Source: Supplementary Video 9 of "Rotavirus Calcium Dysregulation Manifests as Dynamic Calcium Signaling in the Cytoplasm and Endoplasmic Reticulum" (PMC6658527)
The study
The authors make cell lines and human intestinal enteroids that stably express genetically encoded calcium indicators, infect them with rotavirus, and follow calcium by long-term live imaging.

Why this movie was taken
It extends the work from a monkey kidney cell line to non-transformed human intestinal epithelium. Three-dimensional jejunum enteroids expressing the cytoplasmic calcium sensor GCaMP6s (green, brighter when calcium rises; the video legend writes GCaMP5G) sit in diluted Matrigel. Top row: mock-infected (label Mock). Bottom row: infected with human rotavirus strain Ito (label Ito). Left: green fluorescence; right: phase contrast of the same enteroid. Widefield microscope, so out-of-focus light is included. Stated rate one image per 2 min, 6-22 h post-infection. The printed clock runs from 3.0 to 19.0 hours and counts from the start of acquisition, not from infection. Scale bars 100 µm. There is no virus marker in the movie.

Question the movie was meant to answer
How does cytoplasmic calcium behave over time in mock-infected and rotavirus-infected human enteroids, and does it differ between them?

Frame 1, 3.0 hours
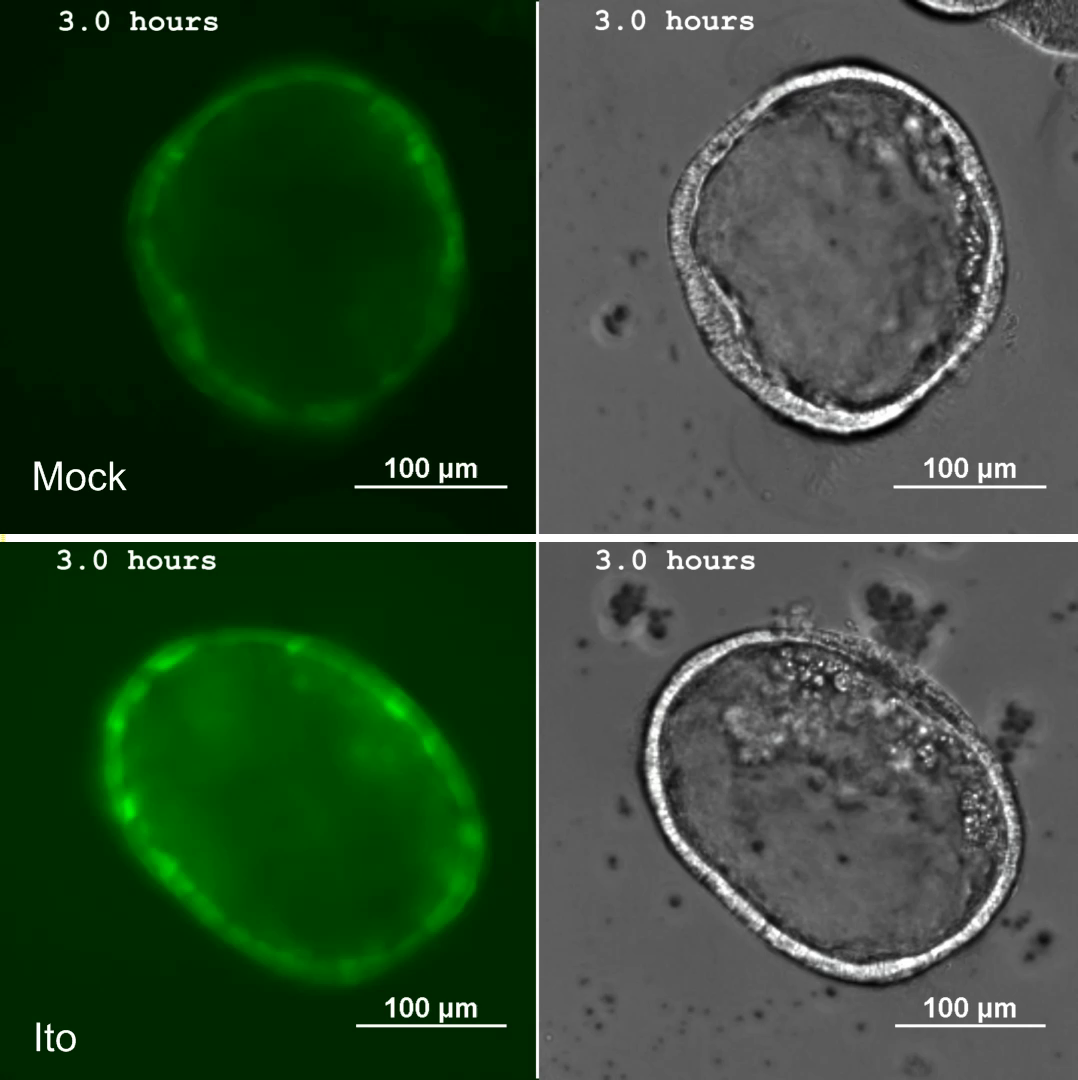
Each enteroid is a closed, single-layered human jejunal epithelium. Its cells descend from intestinal stem cells and normally face their apical side inward, sealing off a fluid-filled lumen, with the basal side toward the Matrigel. At rest, pumps in the plasma membrane and ER keep cytoplasmic calcium low, so brief openings of ER or plasma-membrane channels can act as signals, including for fluid secretion. In other work, rotavirus disturbs this balance through NSP4, a viral channel that leaks ER calcium and thereby triggers calcium entry; the virus needs the raised calcium to replicate. The movie asks whether this happens in non-transformed human epithelium, and whether calcium rises steadily or in bursts.

At this point, probably about 6 h after infection, both epithelia are intact, with a continuous wall around a distended lumen holding granular material, probably shed cells and mucus. The mock wall is thicker along one side, where cells look taller. Its GCaMP signal is dim and fairly even. The Ito epithelium already has several brighter cells or small groups scattered among dimmer neighbours, which fits early calcium elevation in some infected cells. However, uneven sensor expression or overlapping cells in widefield could look the same, and the whole Ito panel, background included, is brighter. Only changes over time can separate these.

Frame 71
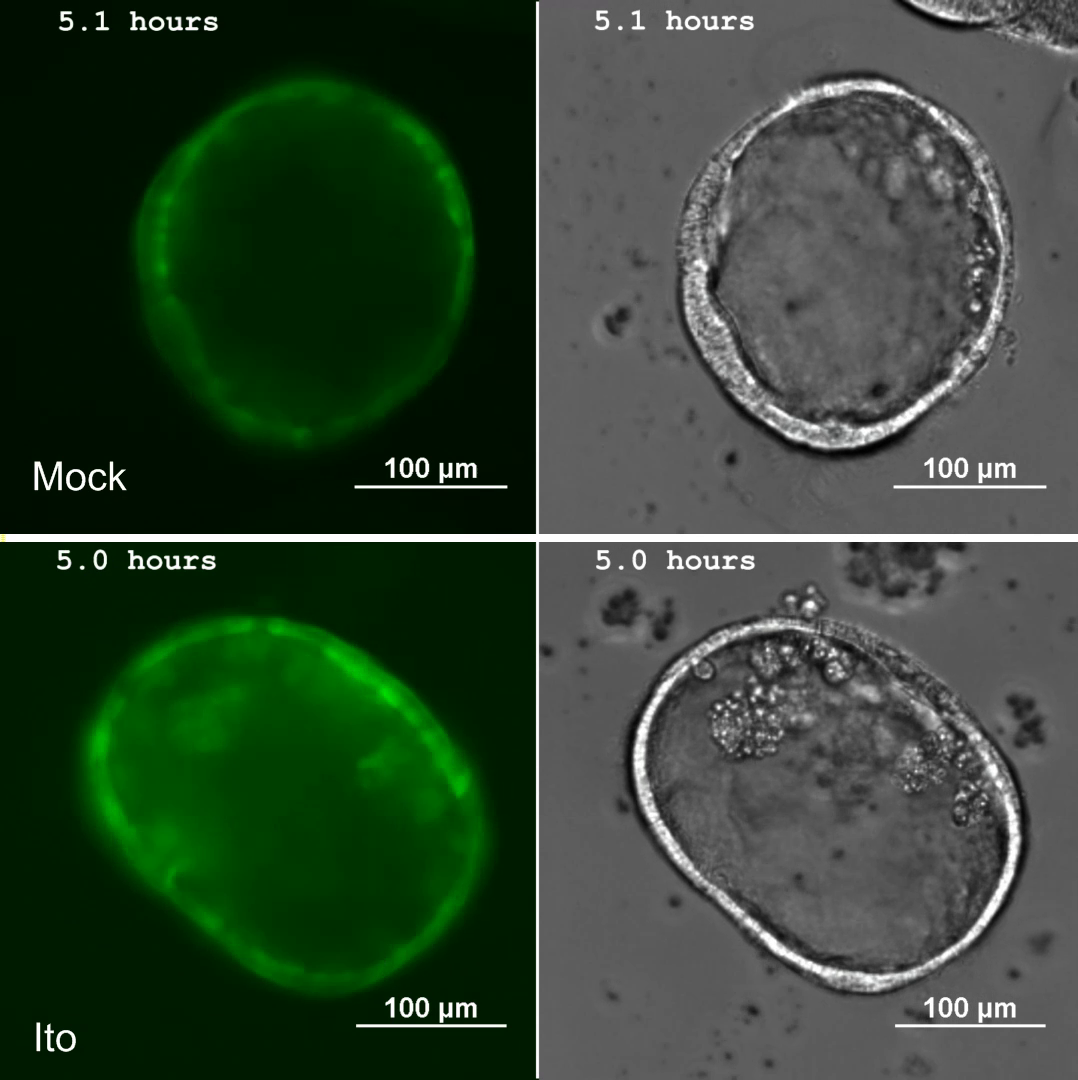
Single cells and small groups in the Ito epithelium flash and recover within one or two images, about two to four minutes, so calcium is being released and cleared quickly rather than held. Such turnover rules out fixed differences in sensor expression as the cause of the shifting pattern. The upper-right wall stays brightest on average, probably because overlapping tissue stacks sensor there. The surrounding haze has dimmed, so some of the earlier Ito brightness was background.

The mock epithelium flickers too, at a similar rate and with a similar change relative to its own, dimmer baseline. Brief single-cell signalling is therefore a property of this epithelium, not yet a sign of infection.

The two enteroids differ more in volume. The Ito enteroid swells by about 8% in cross-section, with its wall still thin, while the mock hardly changes, so Ito cells are probably moving fluid into the lumen.

The Ito epithelium also appears to be shedding a cell: a bump appears on the apical side of the upper-left wall by about 4.1 hours and grows into a rounded body that still touches the wall at 5.0. Luminal clumps carry GCaMP signal, so they probably contain shed cells. Uninfected epithelium sheds cells too.

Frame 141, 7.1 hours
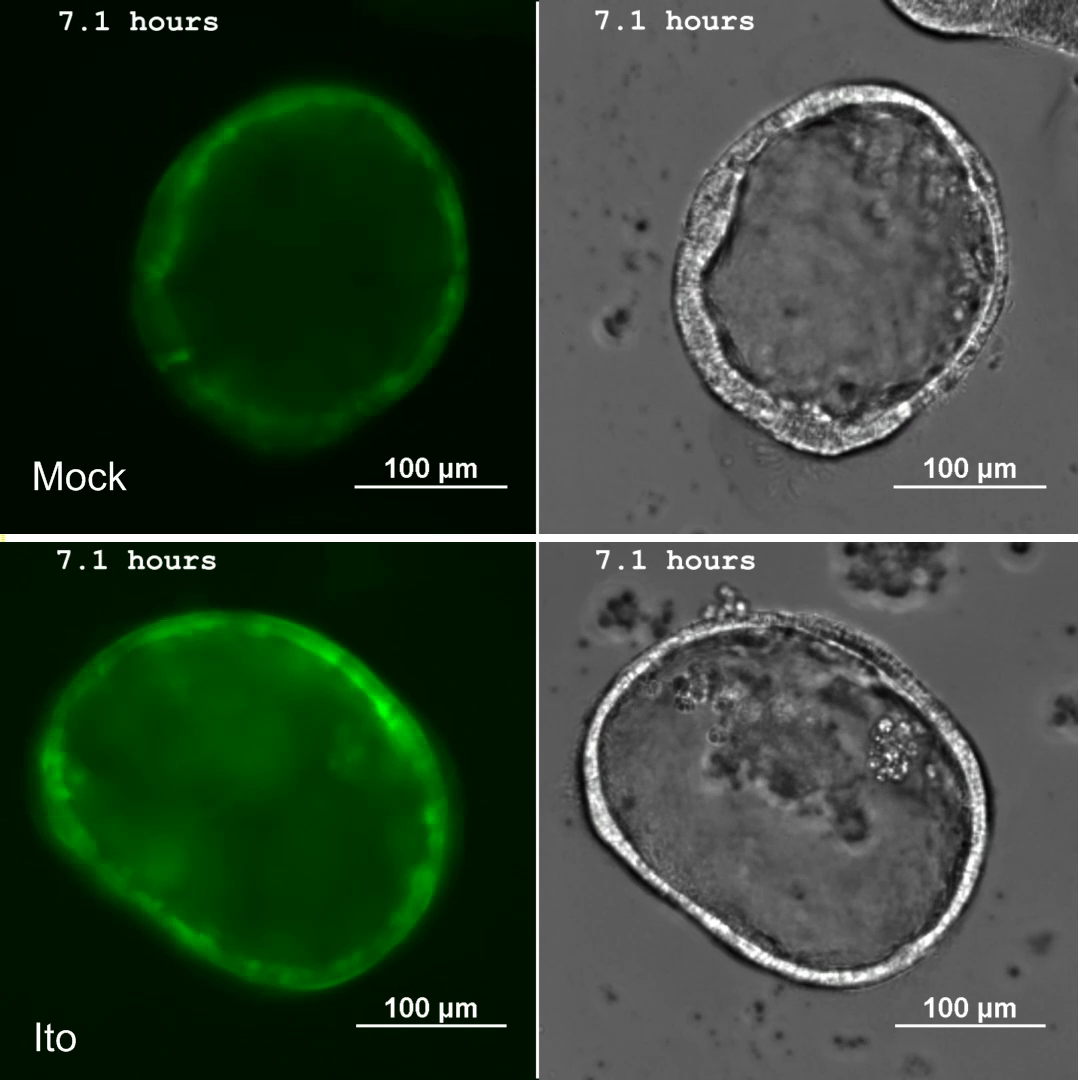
Calcium in the Ito epithelium keeps rising and falling in scattered cells, each flash usually lasting no more than one or two images. Where a wall region looks bright for longer, different flashes are following one another or tissue is stacked, as in the upper-right wall, where phase contrast shows cells overlapping. ER release followed by pump-driven clearance would fit, though neither NSP4 nor the calcium source can be seen here. A somewhat larger group lights the upper-right wall for one image at 5.8 hours.

The Ito enteroid continues to swell, to about 15% more cross-section than at the start, while the mock has begun to shrink slightly. Luminal fluid is therefore probably accumulating in Ito. In other work, swelling of rotavirus-infected organoids is used as a readout of secretion, and is greater with a wave-inducing NSP4 [PMC11740935]; one enteroid cannot show that infection is the cause here.

The rounded cell on the upper-left wall comes loose by about 6 hours and turns granular and less refractile, completing its shedding while the wall stays closed.

Mock cells flash singly and in small groups about as often as Ito cells; a slender cell on the lower-left wall lights up for just the image at 7.1 hours. What separates the two epithelia so far is lumen volume and overall brightness, not the rate of flashing.

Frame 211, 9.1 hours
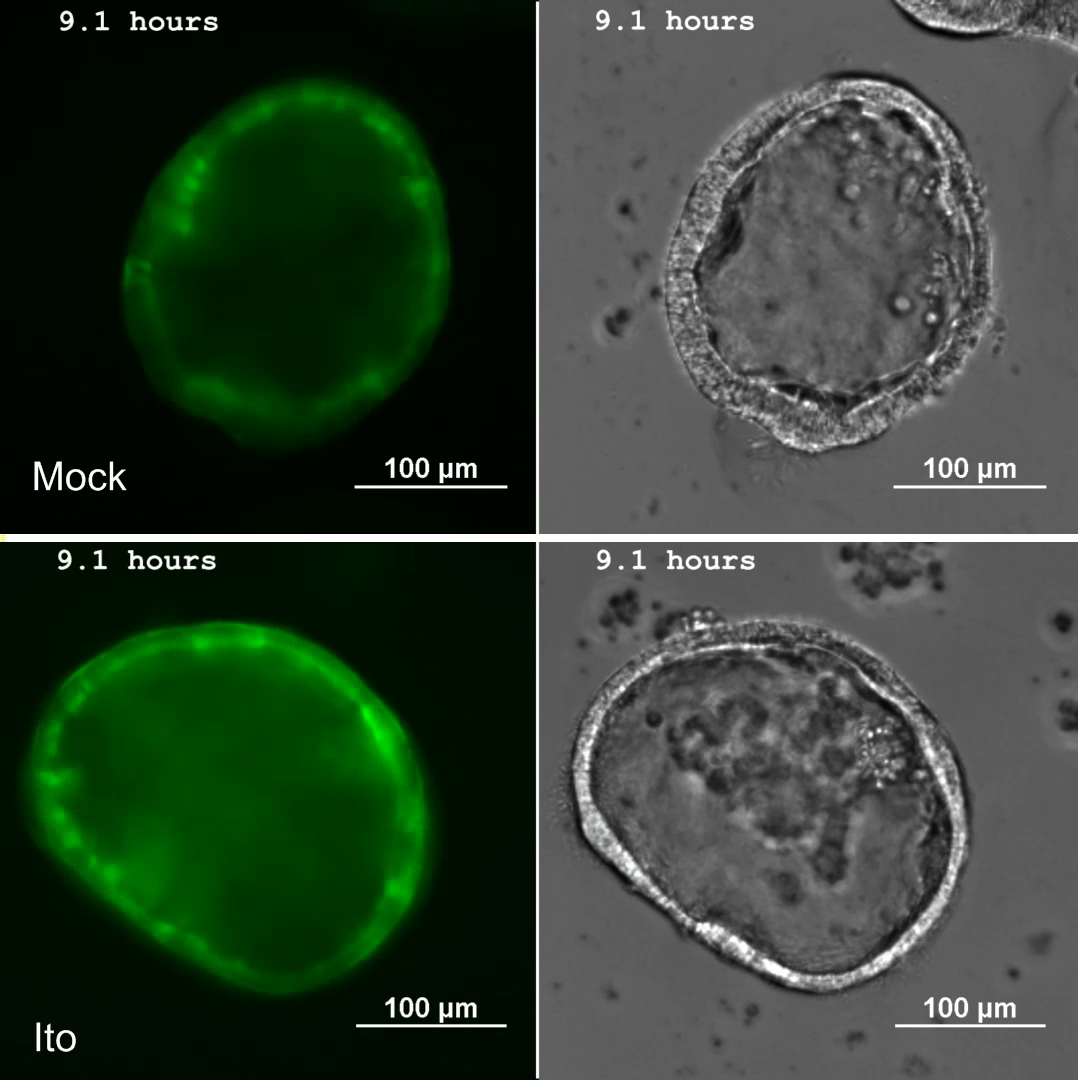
The Ito epithelium now produces its first large, coordinated calcium elevation. At 7.9 hours cells along and above the lower-left wall brighten together over an area equivalent to about 90 µm across, raising GCaMP signal there by some 65%, and the area is back near baseline in the next image, under two minutes later. A smaller patch about 50 µm across, probably out-of-focus wall above the lumen, flares for one image at 7.6 hours. So many cells rising and recovering at once suggests a signal passed between neighbours, though the images are too far apart to show an origin or a front. Between these flares the familiar single-cell flashes continue.

The mock epithelium also flashes throughout, in single slender cells and in groups up to about 30 µm across. Its upper-left wall is more lastingly bright, where thickening tissue adds sensor to the light path. GCaMP activity in small groups is not specific to infection, but the mock shows no flare on the larger scale.

The Ito enteroid reaches its greatest size near 7.5 hours and has lost about 5% of its cross-section by 9.1, so net fluid gain has ended and reversed. The lower-left wall begins to flatten and wrinkle. Dark rounded clumps occupy more of the lumen, possibly because more cells have been shed, or because luminal material has moved into focus. The mock is slowly narrowing, with a thicker wall.

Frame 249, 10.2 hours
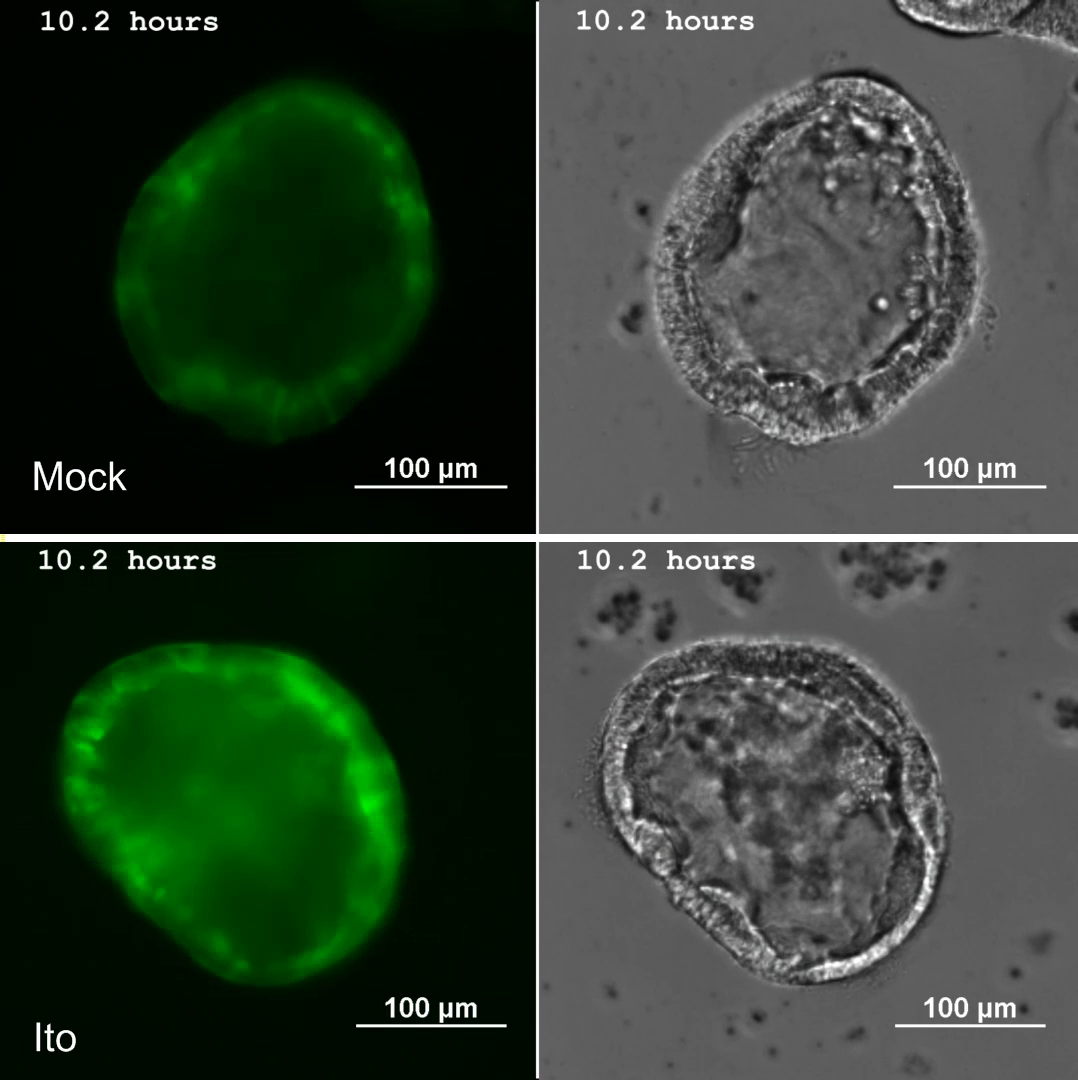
The Ito enteroid is losing luminal volume, and its wall is relaxing from a stretched sheet into taller, more crowded cells. Its cross-section falls by about a fifth in this hour, fastest after 9.7 hours, from about 260 to 230 µm across, while the wall thickens and the lower-left epithelium buckles into the lumen. Fluid is probably leaking out or being absorbed, or the cells are contracting; a rupture is not visible. Having swollen until about 7.5 hours, the enteroid now drains, so whatever drove net secretion has been overtaken.

The mock enteroid keeps nearly the same outline but narrows by about 5% as its wall thickens inward. Some relaxation is therefore not specific to infection, only slower here.

Calcium keeps flickering in single Ito cells and small groups, each bright for an image or two, and a broader part of the epithelium brightens for one image at 9.5 hours. Thicker tissue may now add to the GCaMP signal, especially at the right.

Mock cells flash at a similar rate, and the upper-left patch dims and returns repeatedly, so uninfected cells also signal again and again. Their flashes look weaker mainly because the whole enteroid is dimmer.

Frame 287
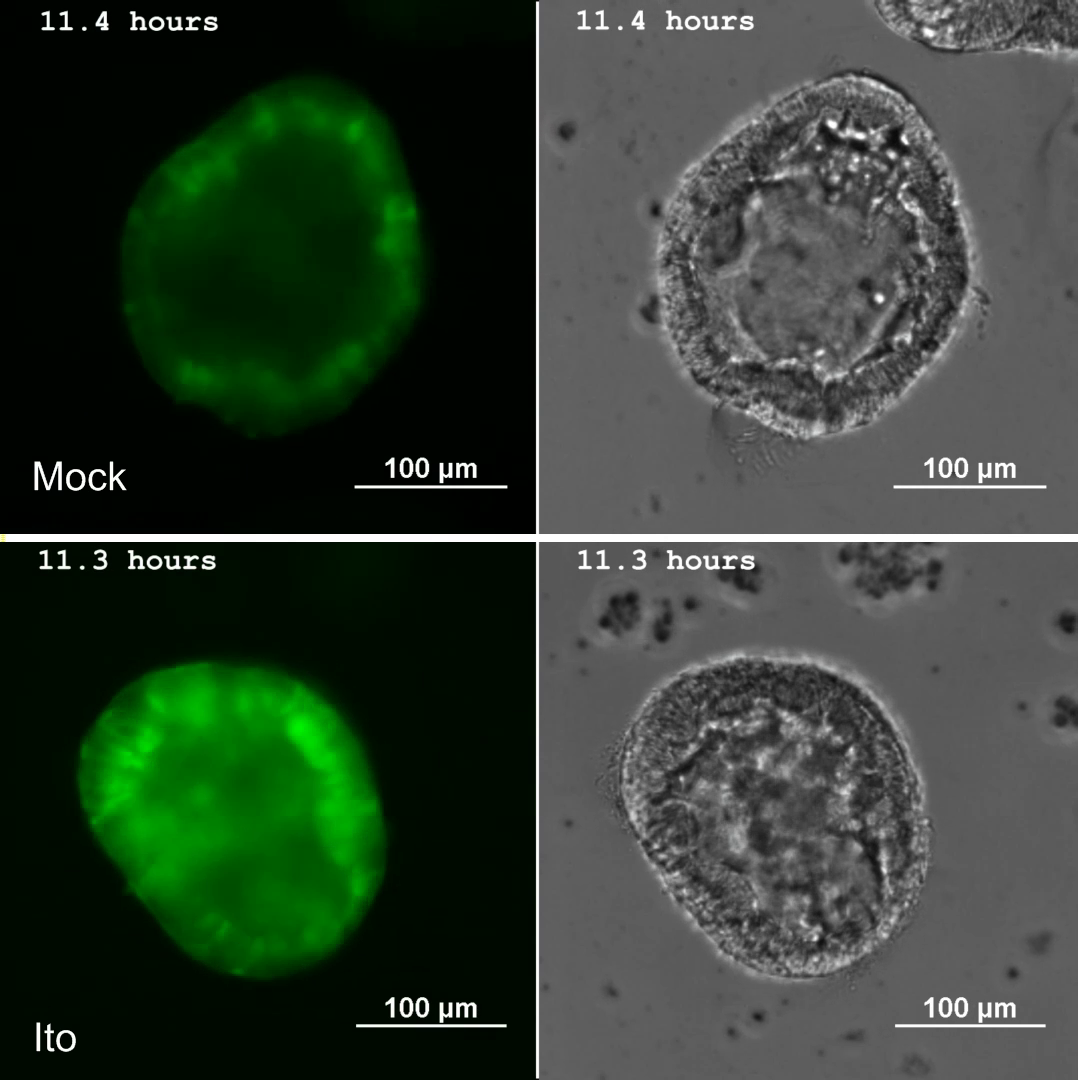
The Ito enteroid continues to lose luminal volume, and its epithelium is now thick almost all the way round. It shrinks steadily from about 230 to 205 µm across, and the thin, stretched lower-right wall fills out into taller cells, while the lower-left buckle merges into the thickened wall. Debris is packed into a smaller lumen. The mock enteroid also narrows, and its wall thickens inward. Fluid loss or contraction remain possible causes in both.

Coordinated calcium elevations return in the Ito wall while its lumen is still open. At 11.1 hours a long stretch of the right wall brightens together, raising GCaMP signal by about 65% over an area equivalent to some 85 µm across, and it is dim again in the next image. A smaller stretch of the lower wall, about 55 µm across, does the same at 11.2 hours. Fast recovery of so many cells fits a signal shared between neighbours, followed by pumping. Between these flares, single cells flash for an image or two. Taller, crowded cells now stack more GCaMP in the light path, so the general brightening along the left and top cannot be read as more activity.

The mock wall flickers in single cells and groups up to about 30 µm across, including an upper-right one at 10.4 hours, without a comparable flare.

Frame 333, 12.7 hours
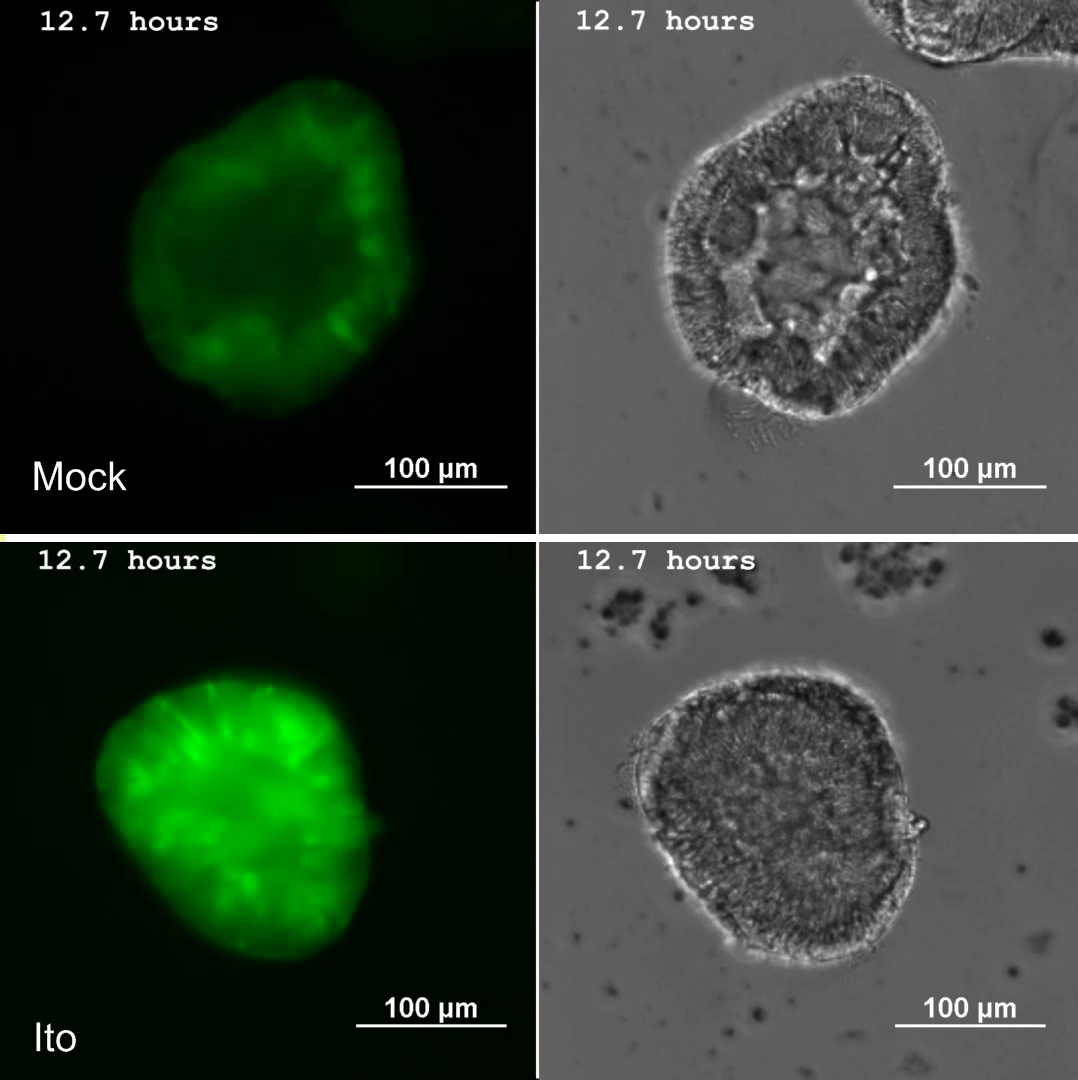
The Ito epithelium has nearly or completely closed its lumen, its walls meeting as a compact mass of tall, crowded cells. The enteroid shrinks from about 205 to 185 µm across; by 12.2 hours only a cleft remains in phase contrast, and by 12.7 no lumen is visible, although overlying epithelium could hide a residual slit. A small body protrudes from the right basal side by 12.2 hours and soon shows faint GCaMP signal, so it is probably an extruded cell, a bleb or a fragment. A leak there is possible, but most shrinkage came earlier.

Collapse does not stop coordinated calcium signalling. At 12.0 hours most of the right wall flares together, GCaMP signal rising by about 80% over an area equivalent to some 90 µm across, and at 12.2 the top of the epithelium follows over about 70 µm. Each flare has gone by the next image. The rising overall glow is different: signal summed over the whole enteroid hardly changes as the area shrinks, so the glow mostly reflects packing of sensor rather than sustained calcium.

The mock wall is also thickening and folding around a smaller but open lumen. Lumen loss is therefore not specific to infection, only further along in Ito. Mock cells flicker singly and in groups up to about 35 µm across, without larger flares.

